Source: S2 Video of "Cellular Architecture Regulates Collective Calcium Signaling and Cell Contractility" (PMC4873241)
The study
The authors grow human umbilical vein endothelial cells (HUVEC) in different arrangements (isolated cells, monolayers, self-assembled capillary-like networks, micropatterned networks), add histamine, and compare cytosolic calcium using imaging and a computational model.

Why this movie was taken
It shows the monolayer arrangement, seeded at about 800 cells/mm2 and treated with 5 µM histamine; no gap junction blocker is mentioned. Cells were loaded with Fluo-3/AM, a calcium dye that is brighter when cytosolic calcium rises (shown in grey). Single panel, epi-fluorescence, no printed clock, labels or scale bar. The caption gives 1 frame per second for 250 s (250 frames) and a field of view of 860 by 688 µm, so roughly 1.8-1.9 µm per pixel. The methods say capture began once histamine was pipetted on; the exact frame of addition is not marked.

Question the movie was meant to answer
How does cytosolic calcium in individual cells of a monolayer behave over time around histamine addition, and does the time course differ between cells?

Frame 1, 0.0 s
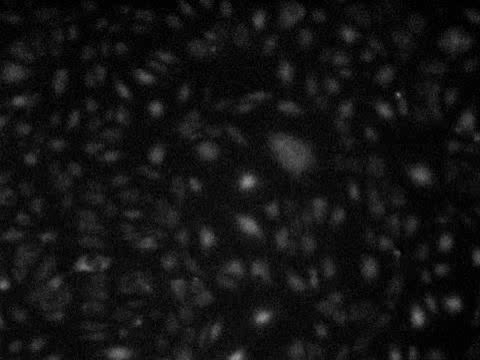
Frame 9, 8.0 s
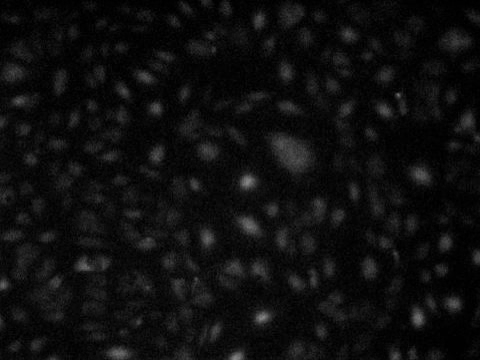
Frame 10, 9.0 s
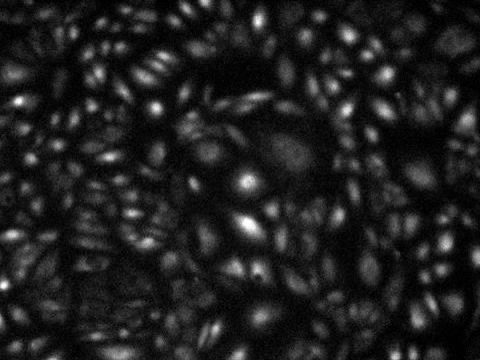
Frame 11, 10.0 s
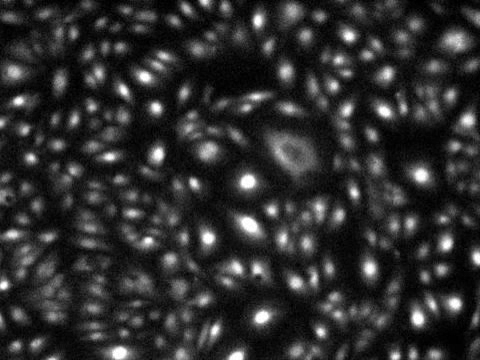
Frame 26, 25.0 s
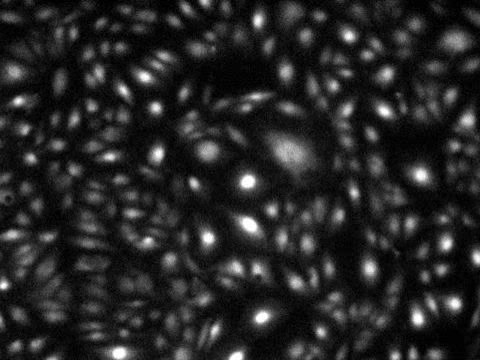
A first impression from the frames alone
Calcium signal fills the cell body before a central oval, probably the nucleus, which then overtakes it. The large cell is near rest at 9 s. At 10 s its body is bright around a darker oval, and by 14 s that oval is its brightest part. The inversion argues against thickness, which would favour the centre throughout. Nuclear calcium lagging cytosolic calcium is known in other work. Entry through nuclear pores, slowed by the size of this cell, is inference. Delayed nuclear-envelope release or different dye behaviour in the nucleus could look similar.

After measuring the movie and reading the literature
Calcium reaches a giant cell's centre last
When histamine hits a sheet of vessel-lining cells, calcium in one giant cell rises from the edge inwards and for about a second leaves a dark oval, probably the nucleus, which then becomes the brightest part; 25 of 74 cells caught halfway through the rise in the same sheet were also centre-last, but 0 of 20 isolated cells were.

What cannot be tested comes first: this movie has no nuclear marker, and one-second sampling with 400 ms exposures cannot time the delay. The test for a general nuclear delay, in isolated cells, came out against it.

One giant cell in the histamine-treated monolayer fills with calcium from the outside in. At rest its centre is about 1.4 times brighter than its rim. At 10 s (frame 11) this inverts to 0.69, and one frame later it is 1.69. The rim has reached 89% of its plateau when the core has reached 25%. The jump is far above noise, and frame 11 is unsaturated in this cell. The inversion takes one second, not four.

At 9 s the thin left margin has begun to rise while the core has not; at 10 s the cytosol on all sides is complete, including the far side. A single crossing wave cannot do that. The late zone nearly matches, but is slightly offset from, the two-lobed bright core that persists for minutes. The natural reading is a large nucleus, or two touching nuclei; the paper's own nuclear stain shows giant cells with large nuclei in monolayers. That identity is inferred.

Why the core is late is less certain. In large isolated cells the bright ovals rise with the cytosol as calcium sweeps across. In the monolayer, 25 of 74 cells caught mid-rise are centre-last on all four sides, against 0 of 20 isolated and 1 of 41 network cells; simulated uniform or sweeping rises with stray light give at most one per run. Most monolayer cells, 143 of 179 partly risen, do not show it. So part of the effect may be a wave converging from the margin, with slow filling of a large nucleus added in the giant cell. I put a material nuclear contribution there at about 55% and pure convergence at about 37%.

The source paper analyses whole-cell traces and decay rates; its monolayer figures show no onset sequence. Delayed nuclear calcium is already known, for example in heart cells, though neurons show no delay and HeLa nuclei mirror the cytosol. Brighter nuclear Fluo-3 can explain the overshoot. The giant cell is therefore a new example of a known kind. What is left as new is the difference between sheet and isolated cells; contact as its cause is untested and rests on one movie per arrangement. Fast confocal imaging with a nuclear stain, with and without a gap junction blocker, would decide.

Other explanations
(1) A converging cytosolic wave from the whole margin, centre last only because it is furthest: about 37%. For: edge-in order at frame 10; 25 of 74 mid-rise monolayer cells centre-last; no nuclear lag in S1; late zone slightly offset from the core. Against: flat ring plateau with a steep fall close to the core boundary on all sides.
(2) One planar wave crossing the cell, no compartment: under 3%. The far-right cytosol finishes before the core; a linear sweep fits with slope 0.001 per px and core residual -0.50. Simulated sweeps through all S2 cells gave 0-1 core-last of 170-189 per run.
(3) Scattered light from neighbours: under 3%. Simulated uniform or sweeping rises with 0, 20 or 40% halo gave 0-1 core-last per run. The simulation is simple and could miss some small-cell cases.
(4) Delayed active release at the nuclear envelope, or dye behaving differently in the nucleus: dye explains the brightness but not a delay; release cannot be excluded.
(5) Thickness, focus, bleaching, saturation, spliced frames: under 2%. A fixed shape cannot invert, and frame 11 is unsaturated here.

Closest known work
Nearest: PMC6373492 (opened): rat ventricular myocytes, Fluo-4 confocal line scans; the nuclear signal appears with a delay and decays more slowly, attributed to diffusion through nuclear pores and slower diffusion in the nucleus. Same: cytosol first, nucleus later. Differs: cell type, electrical pacing, confocal.
PMC1950097 (opened): hippocampal neurons; no measurable delay across the nuclear envelope; its references include a paper on Fluo-3 differing between nucleus and cytoplasm.
PMC8467696 (opened): HeLa with histamine; nuclear and cytosolic sensors give very similar kinetics.
PMC4957432 (opened): nuclear envelope model; cites delays and gradients between cytosolic and nuclear transients.
PMC4873241 (source, opened): none of this.
Left as new: one clear giant HUVEC example in a histamine-treated sheet, and centre-last filling in monolayer but not isolated cells. Ten searches found neither; older paywalled work could exist.

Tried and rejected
Measurements that went against a reading:
- Lag growing with nuclear size: area against core-minus-rim gives rho -0.36, but at matched rim fractions -0.06, -0.39, -0.29, +0.10; blur alone could create it. Not claimed.
- 143 of 179 partly risen monolayer cells are not core-last, and 7 are core-first; simulated uniform rises gave 16-35 core-first, so the test leans against finding core-last.
- Only 8 of 179 pass the strictest absolute ring test (0 in S1 and in the simulations; 3 in S3, where 12 have a ring brighter than the core).
- Slower nuclear decay: core falls slightly faster than ring until about 40 s, then slower, but background clips to 0 late. Not claimed.
- A frame-11 "late core" at (200,374) is a late cell between earlier neighbours. Frame 11 counts (4 of 16) are small and may include such cells.
- The first core/rim comparison (92 lag, 42 lead) was replaced by the four-sector test with controls.
- S1 mid-rise cells show a steep sweep (0.036 per px, core residual 0.00); S2 0.013 and -0.12.

